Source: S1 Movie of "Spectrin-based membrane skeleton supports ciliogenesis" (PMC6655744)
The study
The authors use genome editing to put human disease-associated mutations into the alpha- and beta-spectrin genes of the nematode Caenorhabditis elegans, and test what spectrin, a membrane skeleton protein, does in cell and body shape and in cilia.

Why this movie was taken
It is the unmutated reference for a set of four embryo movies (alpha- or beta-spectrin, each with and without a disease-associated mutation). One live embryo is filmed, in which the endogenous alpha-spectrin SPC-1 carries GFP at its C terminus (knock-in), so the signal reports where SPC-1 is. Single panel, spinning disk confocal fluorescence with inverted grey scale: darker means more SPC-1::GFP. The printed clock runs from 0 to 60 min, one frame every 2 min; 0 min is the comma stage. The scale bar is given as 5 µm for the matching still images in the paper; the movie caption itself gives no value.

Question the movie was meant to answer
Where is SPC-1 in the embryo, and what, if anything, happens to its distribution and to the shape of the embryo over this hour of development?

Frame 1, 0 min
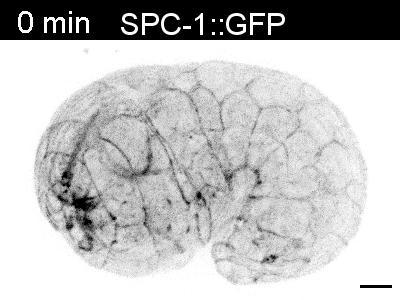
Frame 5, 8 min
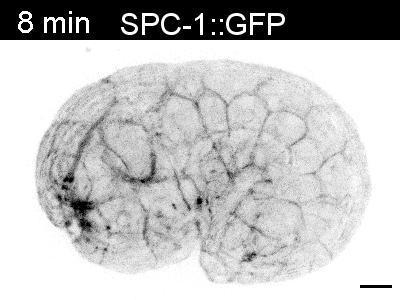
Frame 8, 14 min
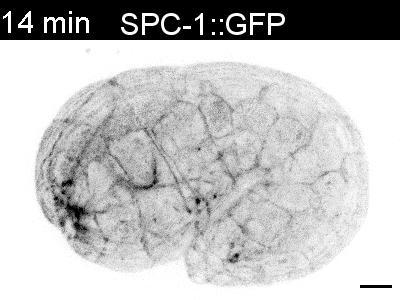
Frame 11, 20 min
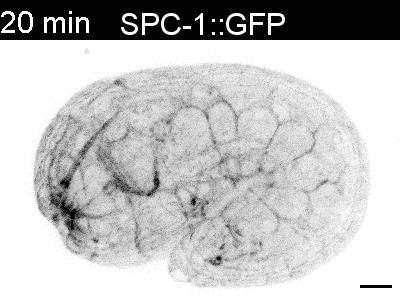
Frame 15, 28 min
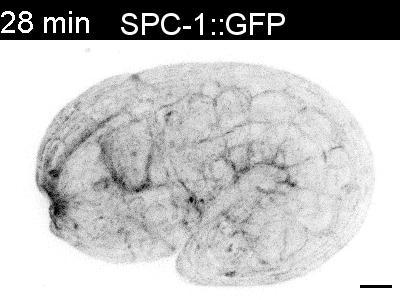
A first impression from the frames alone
The nose cluster and the head band move apart by roughly half their starting distance before the fast movements start. Seen: the densest cluster starts inside the head outline with discrete puncta and small pale gaps around it, and by 22 to 26 min it sits compactly at the front surface. The band's lowest point shifts backward over the same time. Their separation along the head rises from about 8 to 9 µm to about 13 µm, a rough estimate. Notes followed the tail as the length readout and called the front of the head fixed, so this internal stretch was missed. Established: in other work sensory dendrite tips gather in rosettes and are carried forward by the anterior epidermis. Inference: this SPC-1 cluster may be those tips or arcade/pharyngeal apical membrane reaching the surface, with spectrin on a tissue being stretched.

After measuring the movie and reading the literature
Worm embryo nose and head band move apart
In one filmed worm embryo, a bright clump of the skeleton protein spectrin at the nose and a band behind it move apart by about a fifth to a quarter in the flat image; this fits well-described head development, but a turn of the head in depth could produce it too and was not ruled out.

What could not be shown comes first. The claim of a true lengthening inside the head needs 3D tracking, which this flat movie does not allow. I therefore asked whether a rigid head that merely turns could produce the tracks. It could: turns of 16 to 34 degrees fit to 0.72-0.77 pixels if the features span 10 to 20 um in depth, against 0.58-0.59 for simulated true tilt. Only if everything lies within 4 um of depth does tilt fit clearly worse. The passages read do not say whether frames are single sections or projections. The reader's own refutation, head tilt, therefore stands open.

What is seen, in 1 of 1 reference embryo over 0 to 26 minutes, is a steady in-plane separation of the dark nose cluster and the curved band. The reported increase of about half depends on the band's lowest point, which slides along a flat ridge. Four of four recognisable cluster features instead separate from the band's rear corner by 18 to 28%, 2.3 to 3.1 um. Cluster features move forward 0.65 to 3.1 um; the corner moves back 1.6 and ventrally 3.6 um. The outline front stays still and the densest blob goes from 6.6 to 3.9 um below it. The cluster compacts to 0.69, and a dent later forms there.

No other movie gives a clean repeat (0 of 3). In S3 two of two features separate overall, but not during frames 9 to 15; the rise comes later, while the head turns. S2 shows no change (x0.98), probably because it begins at a later stage, and S4 could not be tracked. Nothing can be said about the mutations.

The likeliest reading, at about 65%, is ordinary head morphogenesis. Sensory endings converge on the forming mouth while anterior cells constrict (PMC7900421), and amphid tips are carried forward while cell bodies stay put (PMC6400498). Cluster, rod and band as sensory tips with mouth surfaces, amphid dendrites and nerve ring are inferences without markers. Spectrin enrichment and force at the future mouth were reported with a beta-spectrin tension sensor (PMC4395870); tension is untested here.

The source paper shows both structures in Fig 1F but does not discuss or measure their distance in the passages read. What is left as new is one tilt-uncorrected distance in one embryo. I score it low.

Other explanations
1. Head tilt or roll gives most of the apparent separation (about 30%). For: 16-34 degree turns fit at 0.72-0.77 px if features span 10-20 um in depth; the band drifts 3.6 um ventrally; embryo rolls after frame 14; S3 gains only while its head turns. Against: fails if the features lie within 4 um depth (1.43 vs 0.90 px), and the same features stay trackable for 26 min. The passages read do not say whether frames are single sections or projections, so this stays open. Unequal length and width changes do NOT rule it out, contrary to my first draft.
2. Measurement artefact: explains much of the reported size (about +50% vs 18-28%), not the direction. Lowest point slides; fixed features still separate.
3. Head stretching as part of body elongation, as a contributor (about 25%, not exclusive). For: band corner back 1.6 um. Against: outline front fixed and 3 of 4 cluster features move forward by as much as or more than the band moves back.
4. Focus drift replacing some puncta by others (under 5%). For: small puncta come and go. Against: mostly high frame-to-frame correlation and back-tracking within about 3 px.

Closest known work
Nearest: PMC7900421 (2021, opened by passages): during lima-bean to 1.5-fold, amphid tips are towed and labial/cephalic endings converge on the mouth with arcade and anterior apical constriction; distances to the arcade front measured. Differs: polarity and membrane markers, not spectrin.
PMC6400498 (Fan et al. 2019, opened by passages): amphid rosette tips carried to the sensory depression over 60-90 min while cell bodies stay put, five embryos plotted.
PMC4395870 (FBN-1, eLife 2015, opened by passages): beta-spectrin tension sensor accumulates at the future buccal cavity; pharyngeal attachment increases force at the sensory depression. Already covers spectrin on loaded nose tissue; does not follow the gap to a band.
PMC5874040 (opened by passages): nerve ring assembly begins between bean and comma. PMC5253673 (opened by passages): retrograde extension in head neurons.
Left as new: only the in-plane nose-to-band distance in an alpha-spectrin movie, n = 1, not corrected for tilt.

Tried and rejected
- Centroid to band's lowest point as size estimate: lowest point slides.
- Rigid-rotation fit with free depth: no power, also fits a simulated stretch and needs 53 um of depth. With bounded depth: tilt not excluded at 10-30 um, disfavoured only within 4 um.
- My earlier argument that unequal scaling excludes tilt: withdrawn.
- S3 as a clean repeat: withdrawn, no gain in frames 9-15.
- Dorsal dot as landmark: poor correlation, often 0.6-0.7.
- S4 tracking: wrong point.
- Wild type versus mutant: stages differ, one movie each.
- S1 frames 15-31: rolling.
- First script failed on an import.

